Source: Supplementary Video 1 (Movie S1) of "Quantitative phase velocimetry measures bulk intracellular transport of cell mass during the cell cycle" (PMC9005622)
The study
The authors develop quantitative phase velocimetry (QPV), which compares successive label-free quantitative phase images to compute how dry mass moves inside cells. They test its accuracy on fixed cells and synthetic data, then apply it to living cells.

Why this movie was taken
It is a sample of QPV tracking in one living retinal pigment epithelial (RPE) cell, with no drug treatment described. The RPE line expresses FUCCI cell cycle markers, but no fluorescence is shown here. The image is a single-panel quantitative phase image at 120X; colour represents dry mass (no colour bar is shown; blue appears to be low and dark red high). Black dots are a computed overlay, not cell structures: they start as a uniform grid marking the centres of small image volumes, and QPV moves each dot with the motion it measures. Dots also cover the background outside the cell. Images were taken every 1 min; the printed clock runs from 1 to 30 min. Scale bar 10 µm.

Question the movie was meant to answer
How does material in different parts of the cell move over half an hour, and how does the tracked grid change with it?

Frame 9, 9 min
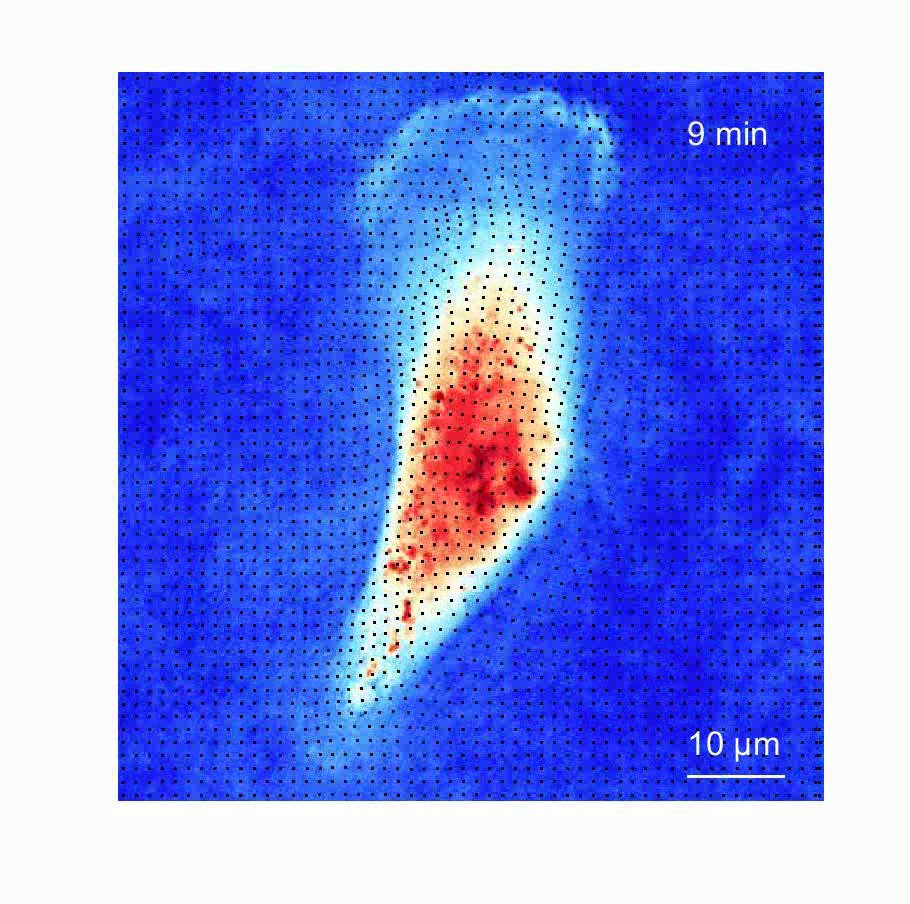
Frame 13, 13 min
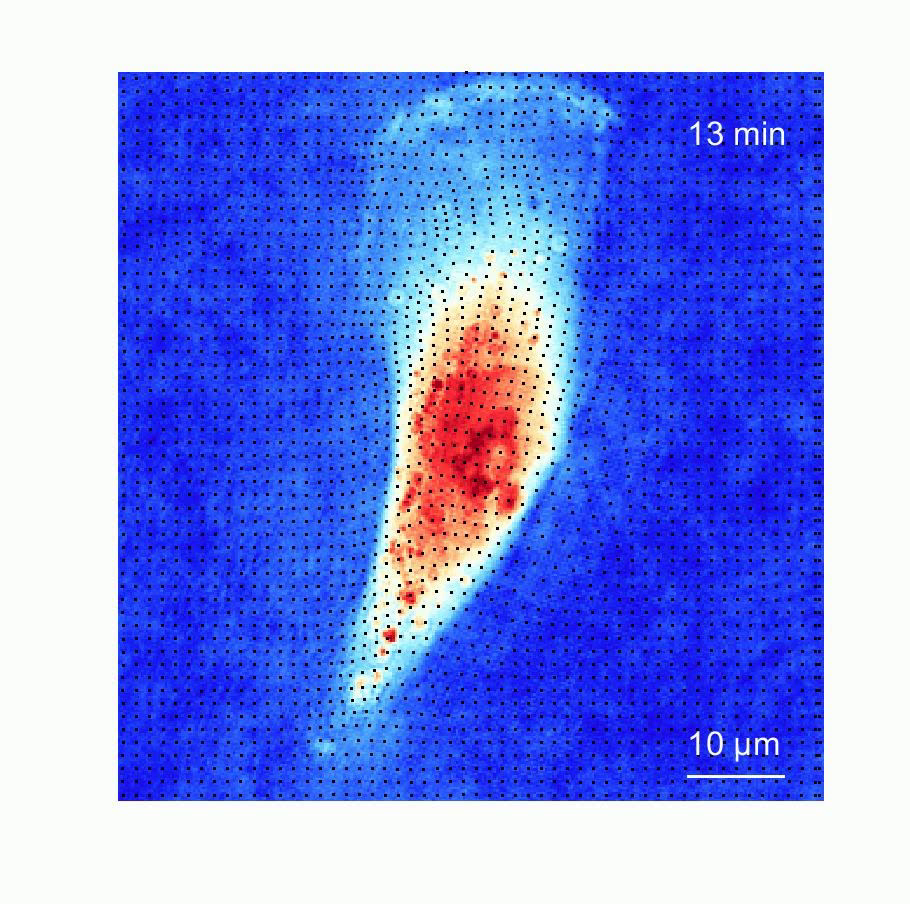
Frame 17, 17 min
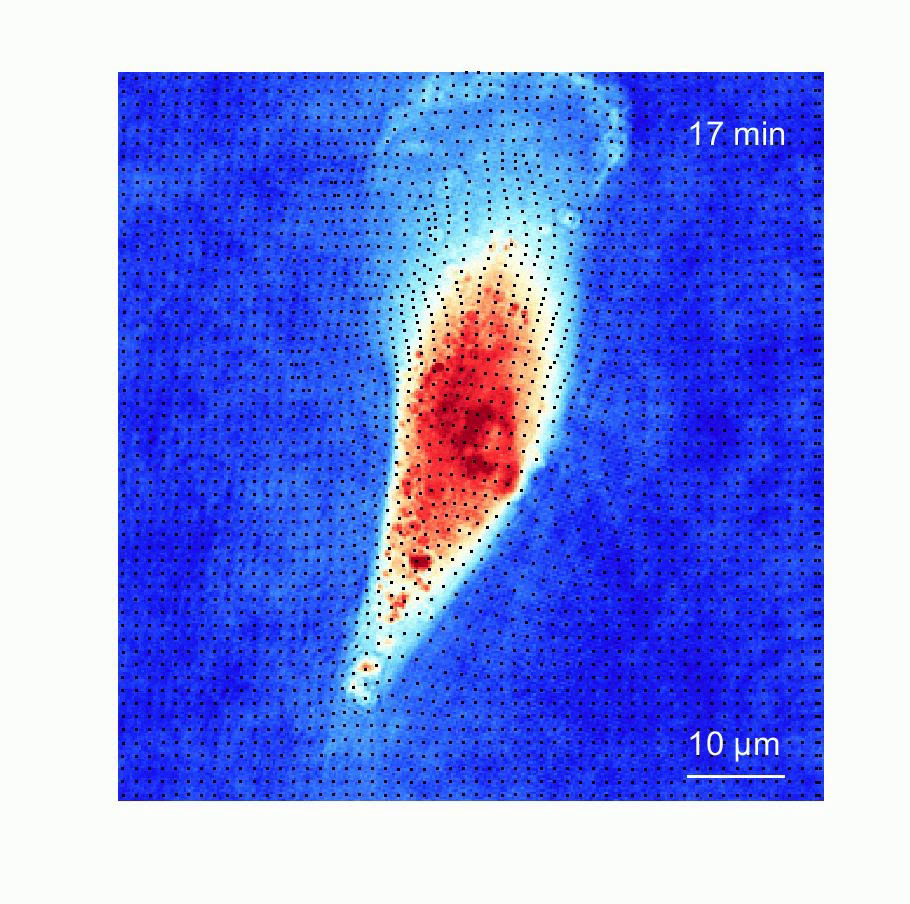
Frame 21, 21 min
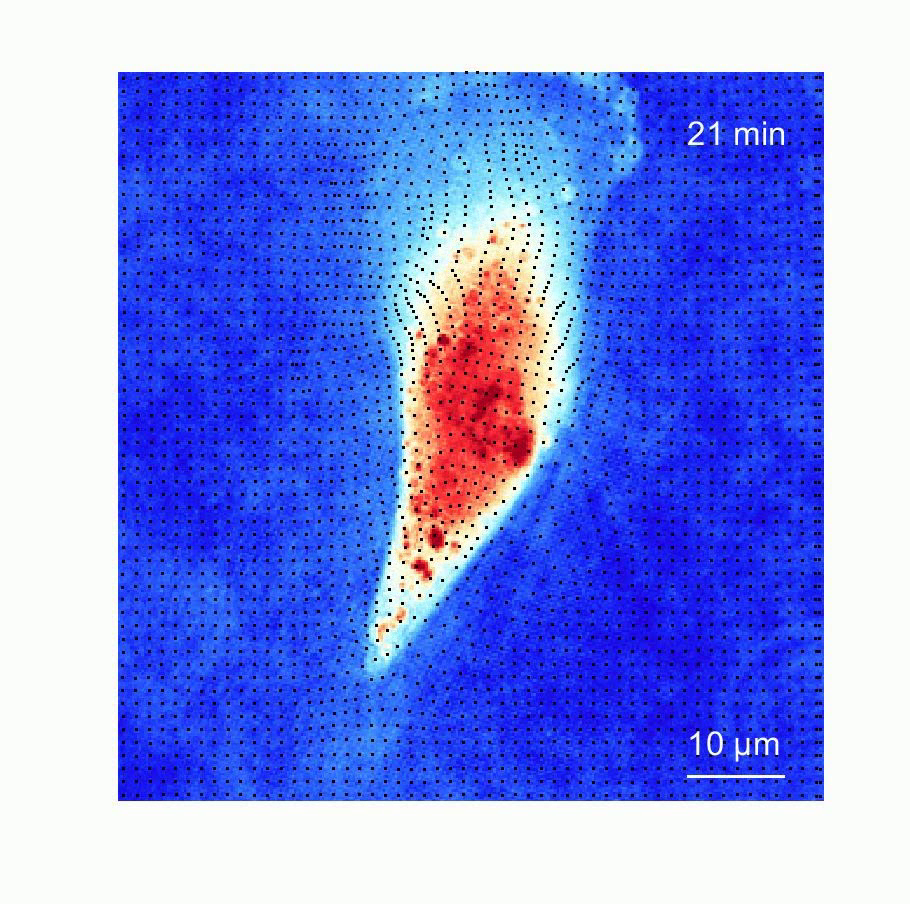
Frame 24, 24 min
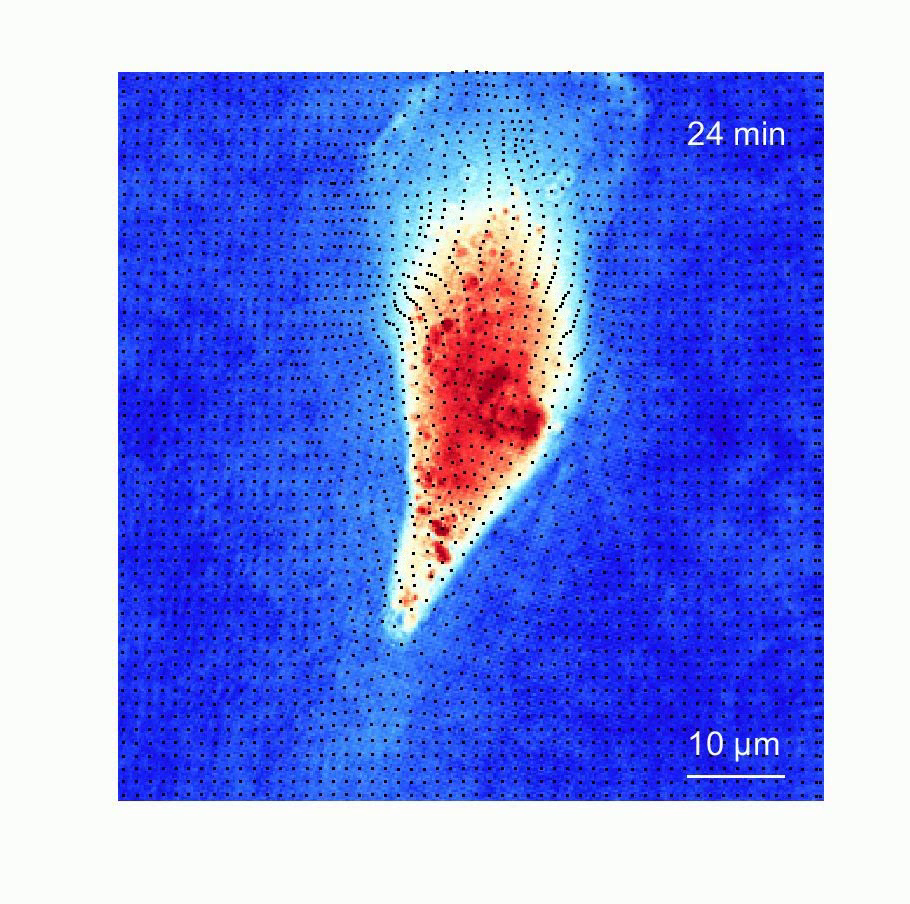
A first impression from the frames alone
The rear lets go in order: flank corner first, tail taper about 3 min later, with a surge of the body. The frames show the flank corner snapping inward and leaving a notch at about 15–17 min. The tail taper holds until about 19 min and then withdraws 3–4 µm in two minutes, while the dense flank clump and body dots take their largest steps. Stick-slip rear retraction is established in other crawling cells. The inference is that losing the flank anchor loads the tail anchor until it fails, so body transport is gated by rear adhesions rather than by steady pull from the front.

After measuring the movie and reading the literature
Tail lets go abruptly; the flank never snaps
In one crawling retinal pigment epithelial cell the tail holds for about 19 minutes and then abruptly starts pulling in while the body moves faster, but the side of the cell draws in smoothly from the first minutes instead of snapping loose, and the body had begun to speed up earlier.

The claimed chain needs four things: a flank snap, a later tail release, a body surge gated by that release, and evidence that one causes the next. The first fails, the second holds, the third holds only in part, and the fourth cannot be tested here. There is one cell and one event; the second movie is the same cell.

Tail. The taper tip is held for 19 frames, then drops 2.1-2.4 µm between frames 19 and 20 and 3.4-3.9 µm by 21, and keeps retracting at about 1.1 µm/min to the end. Against its previous eight steps the jump scores z = 6.5. The wider movie gives the same timing with a smaller vertical step, 1.4 µm, and slight creep beforehand. Background is still.

Flank. The same test finds no flank step above z = 1.4 from frames 13 to 22 at three positions. The corner moves in at 0.44 µm/min until about 14 min and then at 0.08. Against this reading, the corner shows a 0.4-0.6 µm step at 15->16, but flank steps of 0.8-1.4 µm occur in frames 1-6. A global outlier test did not discriminate, so the local test, chosen afterwards, carries the contrast. A pointed corner does form at about 13-20 and persists as the tail goes.

Body. The two largest steps fall at 19-21 in nine of nine tracker settings. The third, 14->15, precedes the tail jump in all nine, and the fitted acceleration is at 13.75-14.5 min; in the second movie it is 14.0-15.5, although 14->15 is unremarkable there. The rise in rate at 14 is at least as large as that at 19. Lag correlation is flat. Release may add to body speed but does not start it. The front does not surge.

Scale. The printed bars of the two movies disagree by 1.97-fold for the same cell. Micrometres here follow Movie S1 and may be too large; timing is unaffected.

Source and literature. Fig. 4 and S15-S16 show this cell only as endpoints, one interval or averages. Figs. 1 and 5 show other cells. Movie S2 displays the faster arrows. The passages searched do not mention tail release. Abrupt retraction of a narrow tail is already described in PMC10881163 and load-then-detach is modelled in PMC3523968.

Judgement: ordinary rear release, seen once. Adhesion, tension and trigger are inference. What remains open is whether body acceleration before tail release recurs in other cells at seconds resolution.

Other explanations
1) Flank anchor failure loads and breaks the tail (first reader). For: the corner slows about 3.5-6 min before tail release and its shape changes; a 0.4-0.6 µm corner step at 15->16. Against: 0 snaps by a test that detects the tail jump at z = 6.5; bigger flank steps at frames 1-6; the corner point persists at 17-20. 0.06.
2) Body moves first and helps pull the tail off. For: breakpoints 13.75-15.5 versus 16.75-17.25 or visible 19; 14->15 step in 9 of 9 S1 settings. Against: that step is not outstanding in S2; flat lag correlation; one event; a single-break fit need not mark a real onset. 0.25 as a contributor.
3) Active rear contraction rather than passive release. For: retraction sustained about 10 min. Against: nothing measured; not distinguishable without labels. 0.4 as a contributor.
4) Drift, threshold or rendering artefact. For: printed scales disagree 1.97-fold, affecting size only. Against: still background, two renderings agree on timing. 0.02.
Rivals 2 and 3 can both accompany the best explanation.

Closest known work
Nearest opened: PMC10881163 (passages), which states that fibroblasts show irregular, abrupt retraction of a narrow trailing edge, often apparently passive after adhesion release. Same: abrupt narrow-tail retraction. Differs: other cell types, no dry mass, no body timing. Left as new: only this cell's timings, including body acceleration before the tail jump; no new kind of behaviour.
PMC3523968 (passages): model of front advance, stress build-up, tail detachment. Differs: theory; its front is fixed during release, here it continues.
PMC7463699 (passages): quantitative phase imaging of spreading fibroblasts; rear stability and FAK. Differs: no release timing.
PMC6863396 (passages): active RhoA-driven rear retraction in 3D matrix and on 2D durotactic gradients.
PMC7490296 (passages): reduced rear adhesion and soma movement in neurons.
Ten searches of titles and abstracts returned no flank-then-tail report.

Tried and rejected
Tail tip at levels 4.5 and 5.5 jumped between granules. Scripts failed in checks (part), 18, 22. The column-averaged S2 front detector stuck and was replaced. The S2 flank lines of a check used the wrong scale (mask areas 449 vs 128 µm²); discarded and redone with image registration at NCC 0.98. S2 micrometre values from checks were not comparable with S1 and are converted here. The global step-outlier test failed its positive control (tail z 2.2, flank up to 4.1). Distal sheet mean was too noisy. Arrows and dots were inpainted before tracking, which may add noise, especially in S2.

